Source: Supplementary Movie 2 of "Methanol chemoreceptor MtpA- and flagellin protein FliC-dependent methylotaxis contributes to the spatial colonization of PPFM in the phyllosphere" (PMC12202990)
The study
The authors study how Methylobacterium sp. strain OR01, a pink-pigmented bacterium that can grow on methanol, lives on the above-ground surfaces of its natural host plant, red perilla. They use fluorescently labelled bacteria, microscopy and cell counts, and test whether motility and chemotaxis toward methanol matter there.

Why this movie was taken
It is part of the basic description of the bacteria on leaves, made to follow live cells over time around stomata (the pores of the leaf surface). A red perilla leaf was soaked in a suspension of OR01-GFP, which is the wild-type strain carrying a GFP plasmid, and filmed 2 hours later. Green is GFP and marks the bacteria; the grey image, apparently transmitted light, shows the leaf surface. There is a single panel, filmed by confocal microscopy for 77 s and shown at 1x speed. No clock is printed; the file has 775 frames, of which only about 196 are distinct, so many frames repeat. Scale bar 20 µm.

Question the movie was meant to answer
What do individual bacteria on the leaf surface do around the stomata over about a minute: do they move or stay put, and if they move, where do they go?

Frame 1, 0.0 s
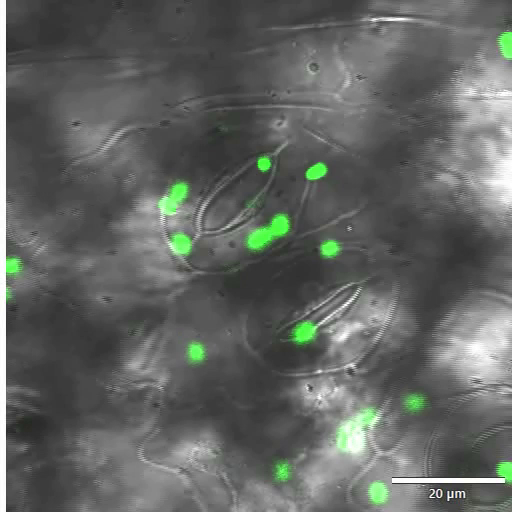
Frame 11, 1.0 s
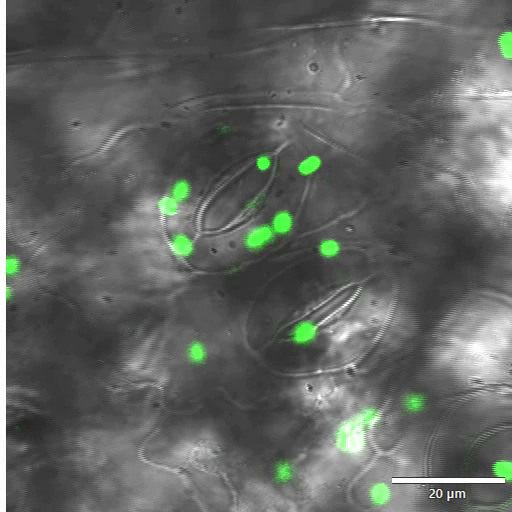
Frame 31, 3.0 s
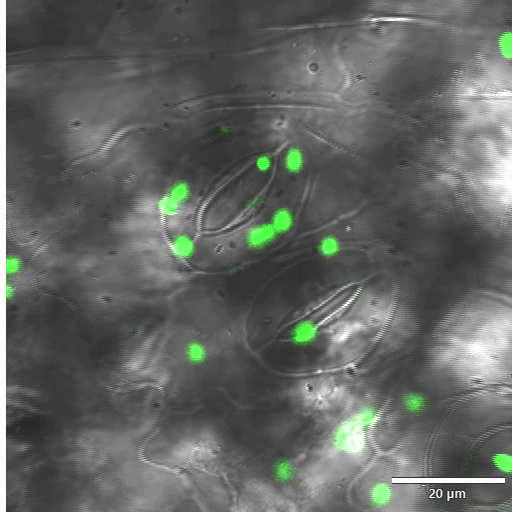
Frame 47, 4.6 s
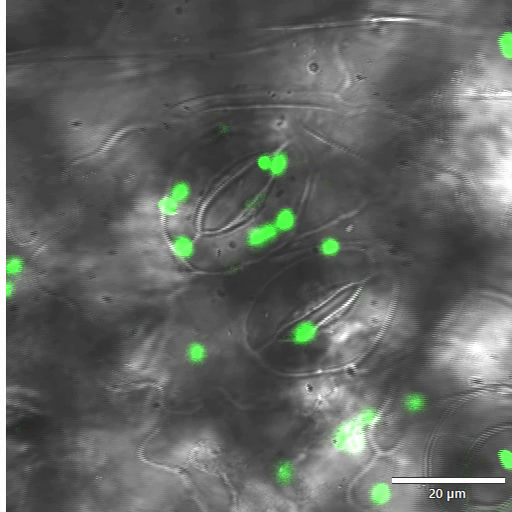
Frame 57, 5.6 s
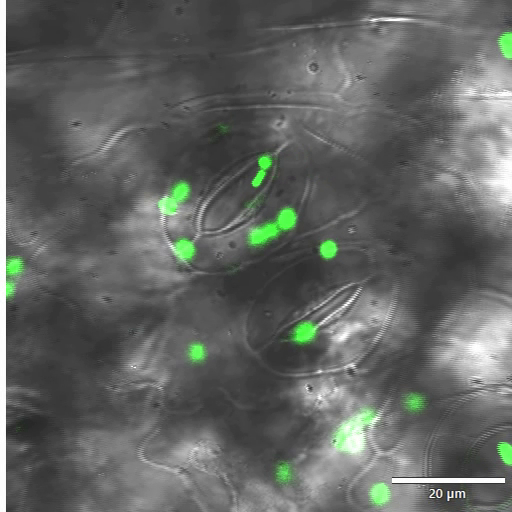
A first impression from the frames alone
Cells from different starting points converge on one gateway, enter at one tip and fade at nearly the same spot. Seen: the first traveller (about 2-4 s), the linked pair's front (about 37-40 s) and the last cell (about 64-66 s) all pass through an area only about 2 µm across, a few µm outside the rim. They then turn in past the same resident. The entrants that can be followed fade within roughly 2 µm of each other inside the outline (6.6, 48.4 and 70.4 s). The notes record the shared tip, but not that the turning place and vanishing place are also shared. Inference: a fixed guide is acting, such as a wall groove, a stationary streamline drawn into the pore, or a narrow chemical plume. Independent run-and-reorient searching would be expected to scatter the entry points more along a wide pore.

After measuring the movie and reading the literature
Four bacteria enter one leaf pore single-file
At one leaf pore, four of four entering bacteria (three of them from a single chain) came in by the same corner, most of them about as slowly as non-swimming bacteria drift in the paper's control film, so what guided them, a slow current, the leaf relief or their own swimming, remains untested.

The test that would settle the cause, beads or flagellum-less cells filmed at many open stomata, is not in this material, and the paper's overnight counts speak against purely passive entry: flagellum-less cells were in 0% of open stomata, wild type in over 95%. What follows concerns one stoma.

Bacteria that live on leaves can slip inside through stomata. Here four cells of a methanol-using leaf bacterium do so within 77 seconds. The first reader saw a shared turning place, entry corner and vanishing place, and proposed a fixed guide.

The shared route is real: 4 of 4 entrants. The leaf does not move. About 4 µm outside the rim the tracks lie within 2.2 µm, narrowing to about 1.1 µm close to it, and 12 detection settings give nearly the same figures. At the rim itself the blobs merge and are clipped, so only <1.5 µm is safe. The three fadings that can be resolved lie 0.7 to 2.4 µm apart, strung along the path. Fading means leaving the focal plane, so cells on one downward path must fade in about one place. It is not a second finding.

The different starting points are overstated. Three of the four begin as one touching chain and leave in order, which makes two independent origins.

The guide is untested. Three of four cells move alongside a visible ridge at the guard-cell border, 0.8-1.6 µm to its pore side. Those three move at 0.2-0.4 µm/s. In the paper's own control film, 8 of 9 non-motile E. coli drift at 0.26-0.88 µm/s on a still leaf, broadly one way. Such speeds therefore need no swimming, and slow liquid movement channelled by leaf relief is my leading view at about 40%. Three results count against it besides the mutant data. Cells cross the same stretch in 6 to 19 seconds, unlike a single steady current. The first cell moves at 2 µm/s. And the control drift is not seen to converge on a pore. Wall-guided flagellar motion, with or without methanol steering, is nearly as likely at 35%: although the fastest cells on glass reach roughly 8-15 µm/s, the median track there is only about 1.1 µm/s.

The paper reports four entries; its Fig. 2E arrows mark the same corner for the first three, without comment on a lane. I also looked at Fig. 4 and Supplementary Figs 3 and 4. Water films entering individual stomata and bacteria carried in film flow are each known. What is left as new is modest: single-file entry by one corner of one stoma, and a control whose drift matches the speed of most of the entering cells.

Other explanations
1. Flagellar motion, slowed and guided by the wall, possibly steered by methanol: about 35%. For: Fig. 4 mutant counts; A's 2 µm/s; differing transit times; B and C rarely step backward (3% and 5% per 0.8 s; D 24%). Against: fastest wild-type tracks on glass reach roughly 8-15 µm/s (top 5 of 254), though the median track there is only about 1.1 µm/s, so slow movement alone does not exclude a motile cell.
2. Surface crawling or weak tethering near the ridge: about 10%. No pili data; cells run 0.8-1.6 µm beside it.
3. Following a predecessor or linked chain: about 10%. For: B and C keep contact, chain leaves in order. Against: A and D arrive alone.
4. Coincidence plus shared origin: about 5%. Two independent arrivals would cross within 1 µm on a rim of about 49 µm some 4% of the time (inference, estimated outline), and the pattern was chosen after the fact.
5. Stage drift, excluded. Focal-plane loss explains the shared fading point, which is therefore not separate evidence.

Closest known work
PMC12202990 (opened, source): same four entries; shared lane and control drift not described.
PMC12445830 (opened), nearest independent paper: water films follow leaf depressions and form a continuous path into individual stomata within hours; no bacteria tracked, no entry corner.
PMC9476585 (opened): flow in thicker liquid films carries motile and non-motile bacteria alike; artificial device, no leaf.
PMC7209104 (opened): chemotactic infiltration model; the passages read do not treat a film current or a single corner.
PMC6482241, PMC5088630 (abstracts only): chemotaxis and stomatal or foliar entry; no single-cell paths in the abstracts.
PMC2753090 not in the open collection, unchecked.
Left as new: measured single-file entry of four cells by one corner of one stoma, and the similar speed of non-motile control cells. Nine searches found no paper on serial entry at one corner.

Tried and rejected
Stage drift: rejected. One steady streamline: came out against, transit times differ threefold. Travel exactly on the ridge: came out against, median 0.8-1.6 µm to its pore side; the ridge line itself was picked automatically as the brightest pixel per row and is rough (it jumps by up to 13 px). Shared fading as separate evidence: rejected. Movie 3 as proof that passive cells cannot enter: weak, no tracked E. coli within 8 µm of a stoma centre in 24 s. Threshold artefact for the narrow lane: rejected over 12 settings. Automatic tracks of C after frame 459 and D after frame 669 lock onto the resident; hand-checked frames and masked centroids used instead. Movie 4 speeds are rough: assumes a 10 s film.

